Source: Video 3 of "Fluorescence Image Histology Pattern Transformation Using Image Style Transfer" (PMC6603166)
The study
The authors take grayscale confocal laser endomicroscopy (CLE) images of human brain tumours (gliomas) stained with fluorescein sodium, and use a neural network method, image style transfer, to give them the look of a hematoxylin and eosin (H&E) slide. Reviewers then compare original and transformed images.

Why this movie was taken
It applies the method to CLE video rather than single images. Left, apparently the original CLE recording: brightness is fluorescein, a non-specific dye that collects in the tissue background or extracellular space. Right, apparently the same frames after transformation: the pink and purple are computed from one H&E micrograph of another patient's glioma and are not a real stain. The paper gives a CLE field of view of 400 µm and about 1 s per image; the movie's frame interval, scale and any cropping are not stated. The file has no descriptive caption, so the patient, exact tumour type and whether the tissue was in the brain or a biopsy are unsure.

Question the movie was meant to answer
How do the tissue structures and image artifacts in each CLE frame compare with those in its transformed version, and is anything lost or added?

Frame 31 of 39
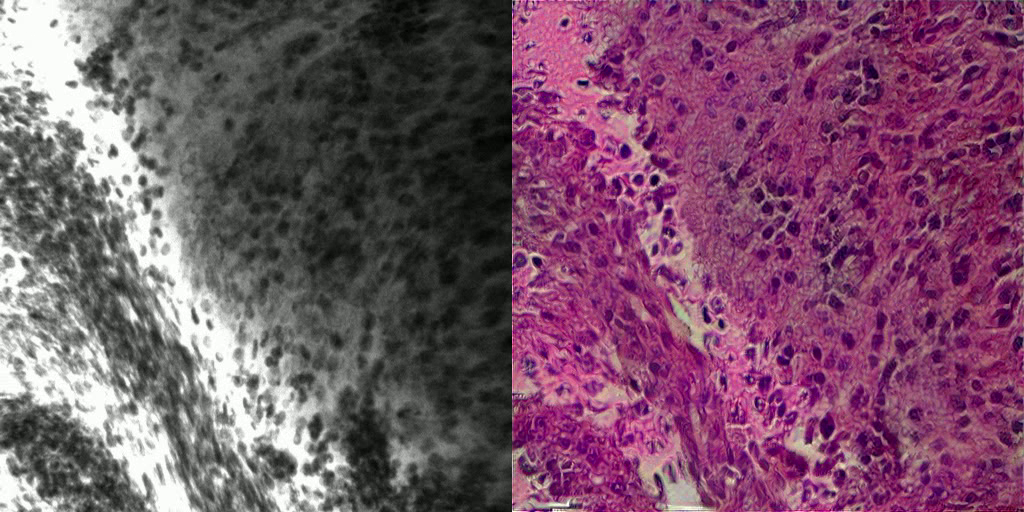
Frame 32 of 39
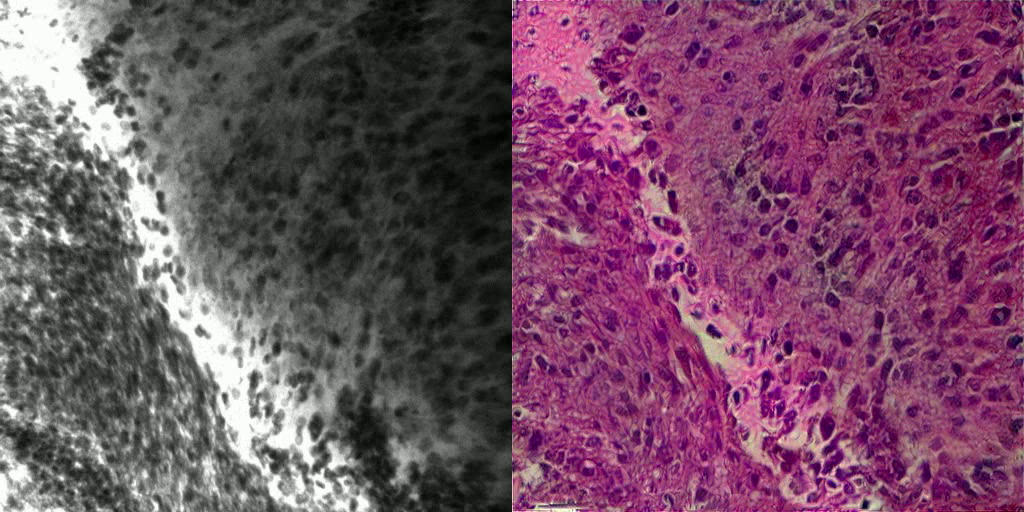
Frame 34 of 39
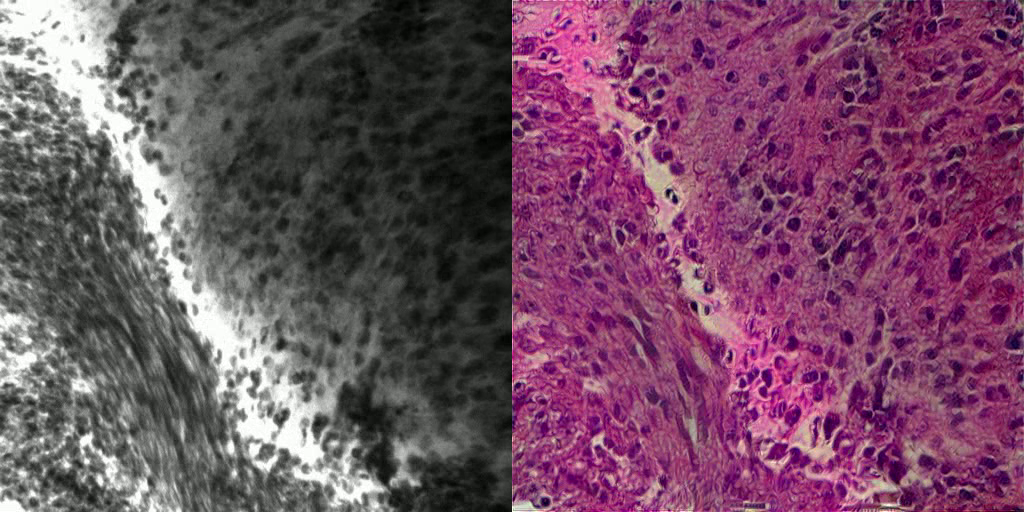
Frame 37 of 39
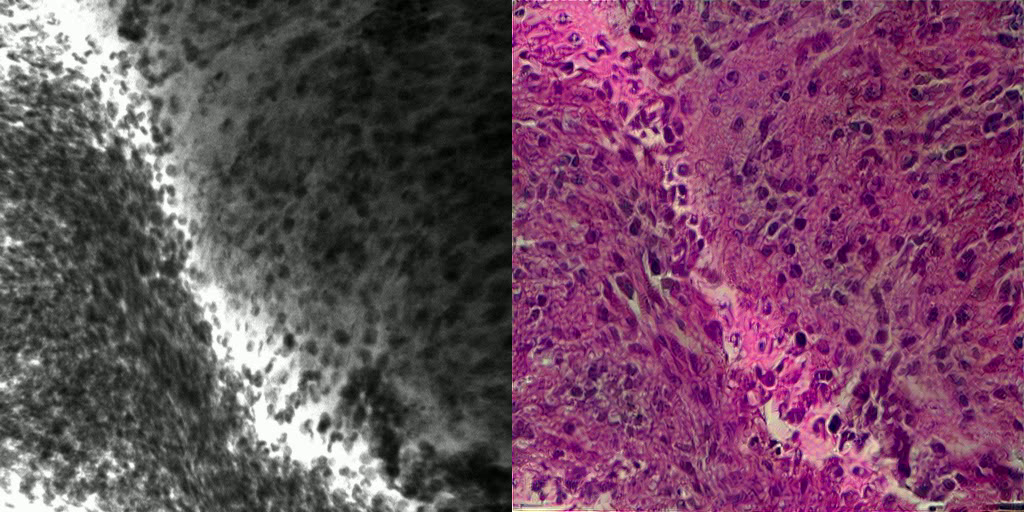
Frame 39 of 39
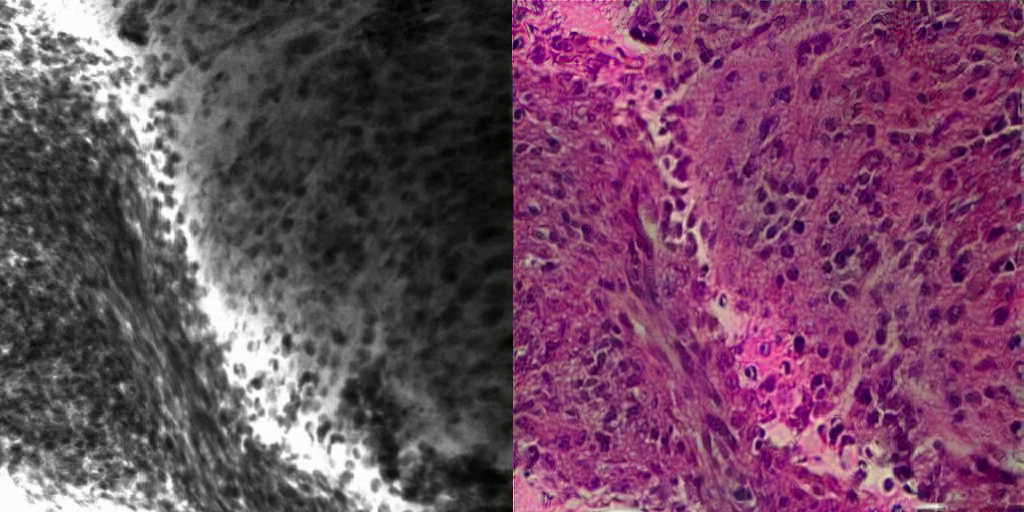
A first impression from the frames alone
The grainy far-side cells may be moving against the scan, so the stream could be one limb of a recirculating eddy. Seen: long streaks in the lane beside the margin lie next to short grains and slivers on the far side, and at frame 29 streaks turn abruptly into slivers within one scan. Established: in a line-by-line scan, objects moving with the slow scan axis are stretched and objects moving against it are compressed, so short grains need not mean slow cells. Inference: the notes' slow far side could instead be return flow, as expected of fluid trapped under a probe rather than in a vessel. The rounder far-side cells at frame 34 favour slow flow there, so the reading may apply only to some frames.

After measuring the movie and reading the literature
Grainy cells beside blood stream: no strong backflow
Cells streaming along the tumour edge are stretched by the slow line-by-line scan, but the grainy cells beyond them mostly lack the squashed shapes that fast backward flow would give, so an eddy is not supported, although a slow return drift in the lowest corner cannot be ruled out.

The test that would settle this, a reversed or rotated scan, is not in the data. What follows reads direction from cell shape in nine usable frames (30-38) of one clip; frame 39's far side is a copy of frame 38.

The movie shows a tumour face, a bright fluid gap with scattered dark cells, a streaked lane, and a packed mass of small dark cells at lower left. The first reader asked whether those short grains are squashed by moving against the scan, making the lane one limb of an eddy. The optical principle is sound and published: red cells look longer when scanned along their motion and shorter when scanned against it.

The lane fits motion with the scan. It is stretched and tilted along the margin in 9 of 9 frames, by an amount that varies between frames. Farther from the margin the stretch fades to none.

The far mass does not show strong backflow. In three of four boxes, cell height matches that of static tissue at the same image position; the same tissue, rescanned as if flowing backward at 0.35 of scan speed, would look clearly shorter. Of 108 far-side windows 4 look squashed, against 58 when those real patches are rescanned at that speed.

Several results cut the other way. The bottom-left box is shorter than static tissue, by an amount expected from backward drift at about 0.2 of scan speed, in 4 of 9 frames clearly. Its tilt, however, is opposite to flow antiparallel to the lane. Three of 36 box-frames have negative tilt, notably in frames 36 and 37. My stricter window rule (5 of 491 windows, all at the image edge) proved insensitive, finding 27 of 108 simulated cases at half scan speed, and tilt alone is a weak test. The static reference is tissue rather than fluid.

The far cells are not frozen: they match the next frame no better than chance, while tissue matches at 0.86-0.97. The frame-29 switch from streaks to slivers, offered as support, is a probe slip, because the tumour distorts on the same rows.

Best reading: cells shearing past a tumour face, fast in a lane and slower beyond. A weak local turn or return drift is still possible. Blood identity, cause of flow, and vessel versus probe gap are untested. Video_1 shows similar streaks; Video_2 is undecided. The source paper does not discuss flow. The nearest work describes cells caught in oozing blood in endomicroscopy of rodent glioma, leaving only a rough velocity profile as new.

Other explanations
1. Strong return flow over the far mass (b -0.35 or beyond): about 0.05. For: grains beside streaks. Against: q in 3 of 4 boxes at static level; 4 of 108 windows against 58 of 108 expected.
2. Weak or local return drift (b about -0.1 to -0.2), chiefly bottom-left: about 0.15. For: q excess +0.07 to +0.16 there. Against: tilt is +0.08 to +0.21 above static, where flow antiparallel to the lane predicts about -0.10. A rightward and backward turn would fit both; so would disc orientation.
3. Far cells fixed: about 0.03; frame matching at chance.
4. Lane cells truly elongated or flow-aligned rather than scan-stretched: about 0.05; may contribute, but strength changes frame to frame (q 0.45-0.76).
5. Very fast forward far-side flow (b>2): about 0.02; predicts large a with q>1, not seen.
Separate question, frame 29: probe slip about 0.95.

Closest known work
PMC6610068 (opened, passages): scanning with red-cell motion enlarges apparent size and scanning against it shrinks it, D_app = D·Vscan/(Vscan - V). Same principle; it uses two-photon line scans along vessels, not the slow axis of CLE frames.
PMC6616132 (opened, passages): FNa CLE in rodent glioma; tumour cells 'captivated by the stream of oozing blood', especially at the slice border; red cells as dark moving objects; 1.26 s frames, and individual blood cells not always trackable. Same kind of setting; no shape-based velocity, shear profile or eddy in the passages read.
Left as new: only a rough shape-based velocity profile in this one clip; no new biology.
Not opened: PMC9022085, PMC6043805 (search listings).

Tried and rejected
Scan direction from tissue continuity: inconclusive (4.07 vs 4.04 px in x, frames 5-26; x and y disagree for 30-38), so only motion relative to the scan is discussed. Cell tracking between frames: at chance, no direct velocity. Counterflow window rule: kept but downgraded, finds only 27 of 108 simulated b=-0.5 cases. Absence of tilt reversal: downgraded likewise. Mirrored right edge as optical reference: rejected, holds tissue anisotropy (q 1.02-1.26).

